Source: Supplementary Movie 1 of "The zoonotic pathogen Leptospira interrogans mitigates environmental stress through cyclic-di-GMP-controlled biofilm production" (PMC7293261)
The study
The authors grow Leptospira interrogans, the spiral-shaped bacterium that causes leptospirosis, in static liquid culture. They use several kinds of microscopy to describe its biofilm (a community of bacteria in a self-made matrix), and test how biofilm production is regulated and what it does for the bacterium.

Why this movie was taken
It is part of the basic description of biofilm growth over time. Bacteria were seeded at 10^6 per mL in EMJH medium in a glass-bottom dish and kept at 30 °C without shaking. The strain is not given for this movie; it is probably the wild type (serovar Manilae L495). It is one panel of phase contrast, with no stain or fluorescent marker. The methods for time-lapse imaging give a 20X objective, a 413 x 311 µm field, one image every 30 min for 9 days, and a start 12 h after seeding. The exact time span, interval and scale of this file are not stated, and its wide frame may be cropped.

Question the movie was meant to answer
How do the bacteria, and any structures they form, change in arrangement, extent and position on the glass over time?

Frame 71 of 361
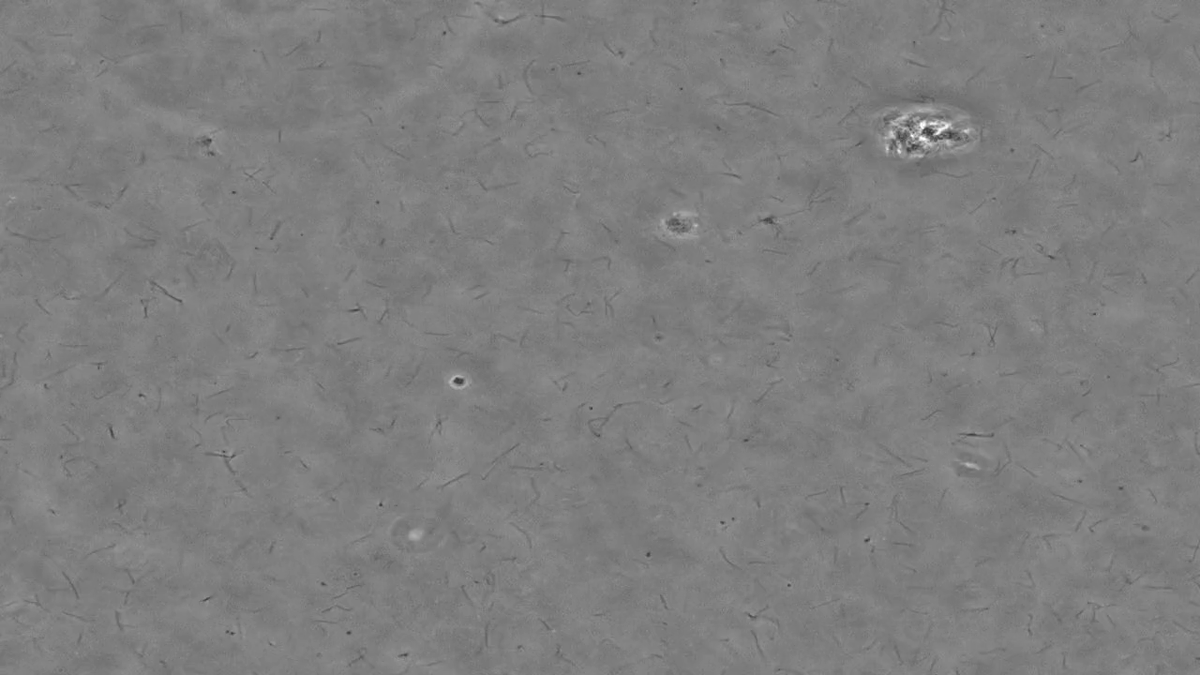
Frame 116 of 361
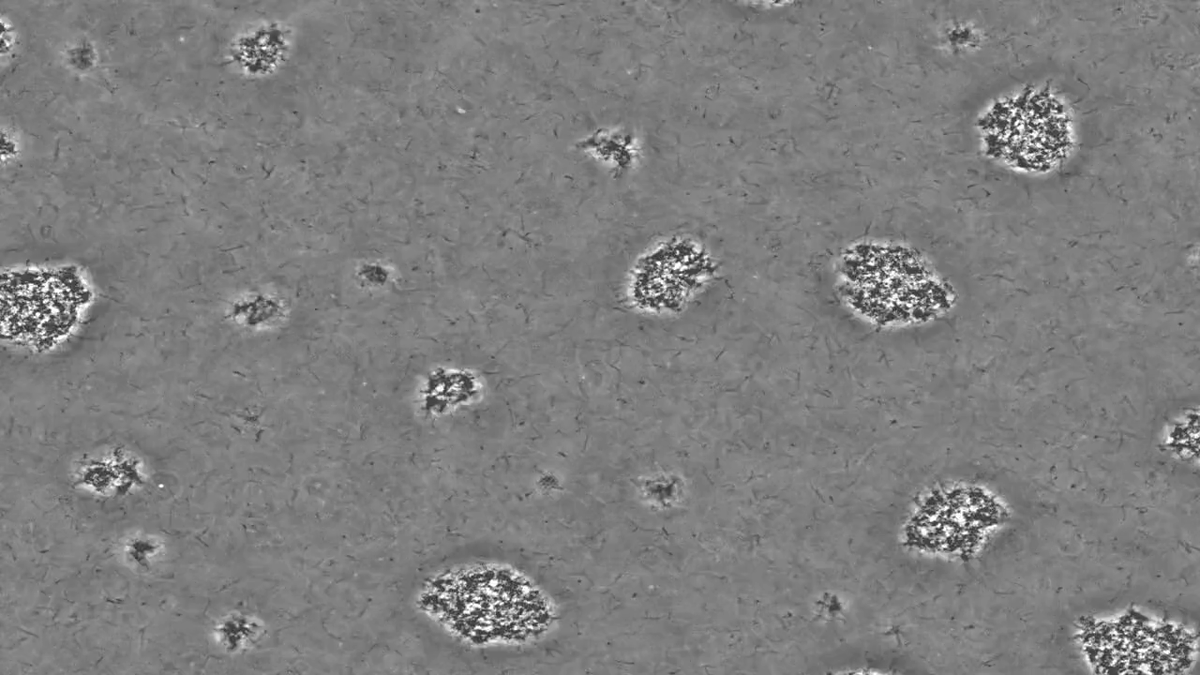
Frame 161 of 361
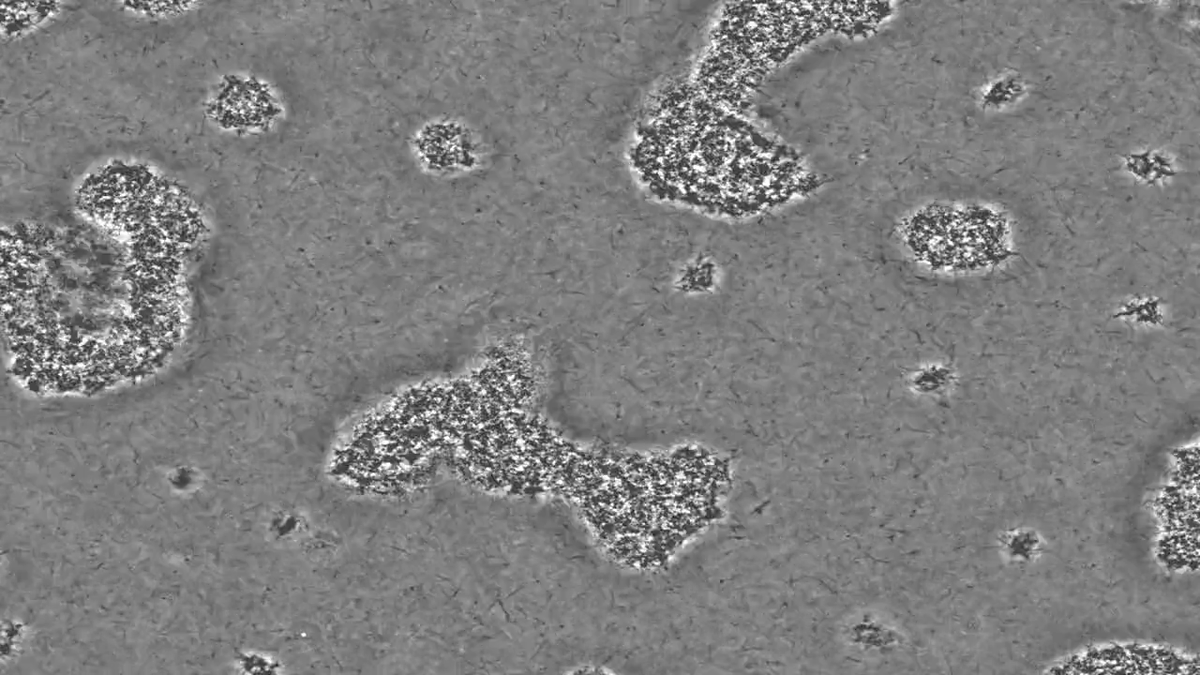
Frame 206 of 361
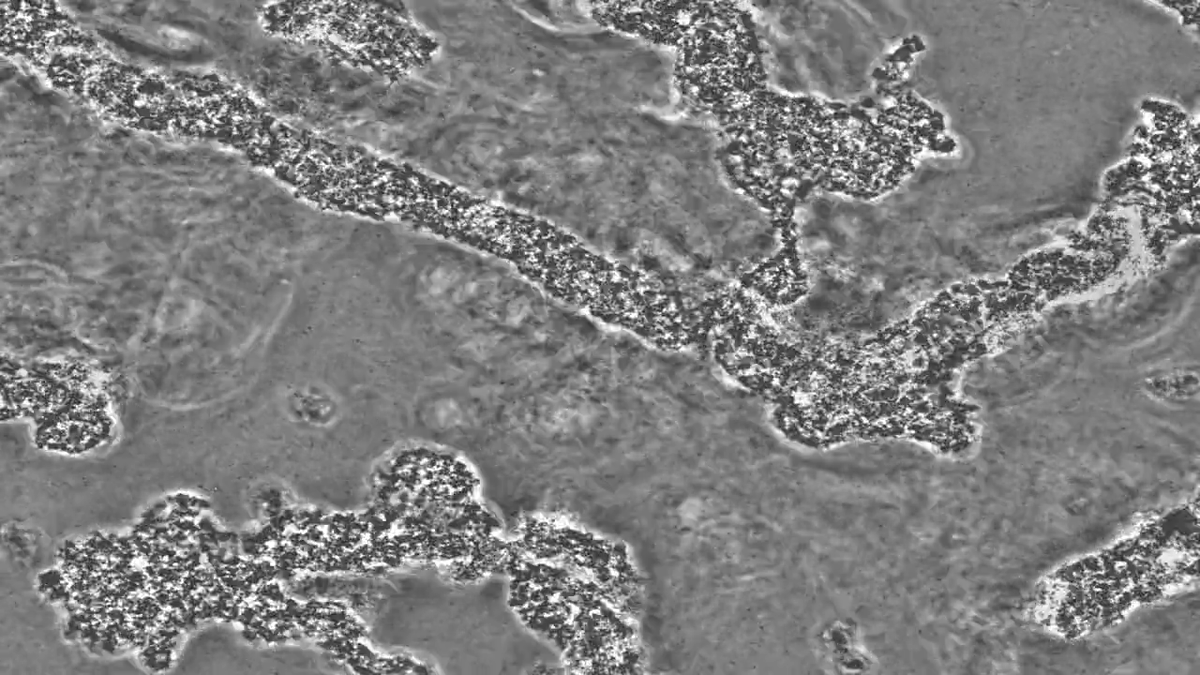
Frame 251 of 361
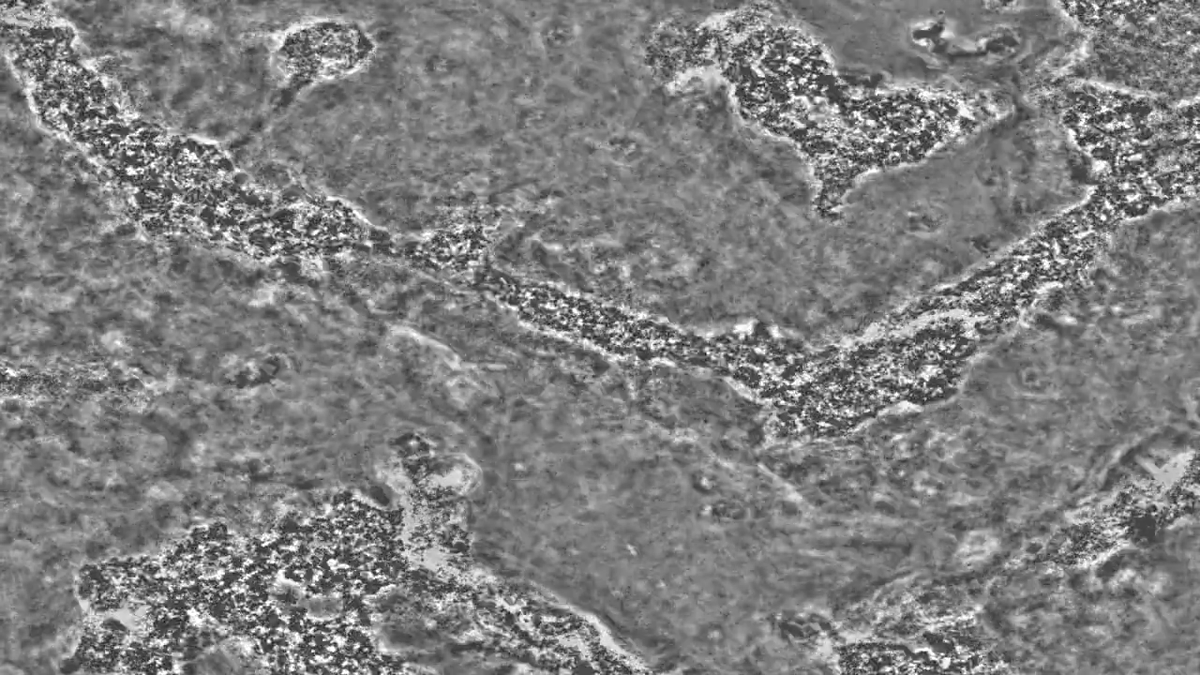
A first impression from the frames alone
Thin granular veils lie between dense arms before slim cords exist, so cords may condense from sheets as well as from end-to-end joining. Seen: at 161 a dense crescent partly encloses a paler granular interior. At 165 a less dense granular stretch links two dense bodies. At 175 broad granular veils fill the spaces between arms of the cord, and more diffuse granular areas remain at 186. By 206 the cords are slimmer and sharper, and most spaces beside them lack that coarse veil. Inference: the cords may be thickened rims or folds left when a sheet of cells and matrix thins, opens or contracts, a dewetting-like process. The notes explain the network mainly by collision and bridging of aggregates and treat the blurred material as biomass at other heights. Out-of-focus aggregates are the main alternative, and the structures move too far between sampled frames for every veil to be followed.

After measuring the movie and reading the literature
Biofilm rings may open into cords
Pale grainy patches beside the arms of a growing Leptospira biofilm are mostly blurred, probably raised, parts of the same mat, and in the one pocket that could be followed a ring with a pale centre opened and left a cord, although the first long bodies form by clumps joining end to end.

Leptospira clumps crawl over the glass, meet and fuse into a network. The first reader saw pale granular veils between dense arms and proposed that slim cords are rims left by a sheet that thins, opens and contracts.

What the idea needs and cannot get here comes first: no height and no label, so neither lifting nor transfer of material from veil to cord can be measured. Two measurements also go against parts of it. Veil-like texture grows instead of clearing, from 3% of the field at 161 to 23% at 206, though its look becomes finer. And long bodies first form by clumps joining: 13 of 18 elongated body-frames before 172 have almost no veil beside them, including 6 of 6 away from the frame edge. Those bodies are thick, so slim cords could still come after veils. Median cord width drops from about 60 px at 165 to 46-50 px at 180-207.

The veils themselves are real. In texture, 514 of 514 veil patches have less fine detail than dense biofilm in their own frame, and 433 of 514 less than nearby glass or the fixed limit; 0 of 289 dense bodies fall under that limit. Blurring dense biofilm reproduces this ratio and lowering its contrast does not. So most veils are out of focus. The result is weaker where it matters most: only 7 of 19 pale holes enclosed by dense biofilm pass the strict test, and the blur match fails at the coarsest scale. Some interiors could be thin rather than raised.

One pocket could be followed. At 177-178 a dense ring holds a pale centre. At 179 its upper right opens, at 180 a Y-shaped lower wall remains, and by 181-182 there is a single cord with little coarse veil above it. This is one event at thirty-minute steps. Arms sliding apart or lifting would look alike.

The source paper holds both halves. It reports spreading followed by contraction to a void, pairs a similar pale centre with a hollow in confocal (Fig. 1g), and shows a foam-like mat with open basal channels (Fig. 2). Supplementary Fig. 1 shows rings and, separately, coalescence into a cord. In Supplementary Movie 2, 2 of 2 ring centres measured are blurrier than their rim, but no ring opens into a cord.

My verdict: veils partly confirmed; opening from within is partly supported by one event; condensation of a thin sheet is unproven. Joining end to end remains the seen start of long bodies. Confocal stacks every few minutes over frames 160-210 would decide.

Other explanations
1. Dewetting-like thinning of a sheet on the glass, with rims becoming cords, as the main route: about 15%. For: 19 enclosed holes, 12 not clearly blurred; cord slimming; the 177-182 event; opposed veil and dense area (r=-0.66 at 172-206), although these classes exclude each other so the sign is partly built in. Against: 13 of 18 early elongated body-frames have almost no veil nearby; most veils are blurred (433 of 514); lag correlations are weak (0.35 veil first, 0.12 dense first). Falling dense area with rising haze does not decide, since contraction also shrinks projected area.
2. Separate aggregates floating above the focal plane: about 15%. For: blurred free-standing components exist (142 of 514 are not beside large dense bodies). Against: 372 of 514 border large dense bodies. A sliding overlap of arms could also mimic 177-182.
3. Sparse in-focus cells or matrix throughout: about 5%. Against: 433 of 514 are below nearby glass or 1.0; in-focus small clumps give 1.13-1.26.
4. Focus drift or display scaling: about 5%. Against: dense biofilm and single cells are sharp in the same frames. For: dense ratio slips from 1.52 to 1.27 by 206, which may add to late haze.

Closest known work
PMC7293261 (source, opened) is nearest: it reports coalescence into cords and, separately, spread-then-contract voids with hollow mushroom form. New here: one event in which a ring seems to open into a cord, linking the two. PMC8481357 (passages opened): Flavobacterium microcolonies move on a base narrower than the body, merge and form chains; no rings opening into cords in what I read. PMC8132470 (passages opened): Neisseria microcolonies join by a liquid-like bridge; no holes. PMC11442865 (passages opened): Leptospira biofilm transcriptome; no network shaping in what I read. Dewetting searches returned mostly polymer, metal and liquid films, not opened.

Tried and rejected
Corrected from my first version: a 168 body was offered as a veil-free slim cord, but its nearby veil is 6% of body area and it is 75-79 px wide, so it is not one. My claim that bars refute 'before slim cords' was too wide and is withdrawn. The first veil mask included halos and single cells (50% at 150) and was replaced; hand-drawn boxes in a check mixed classes and are not used. Pixel-transition and lag tests were uninformative because structures move far between frames. Global defocus was tested and rejected as the main cause. Few literature searches were made, so absence is not shown.

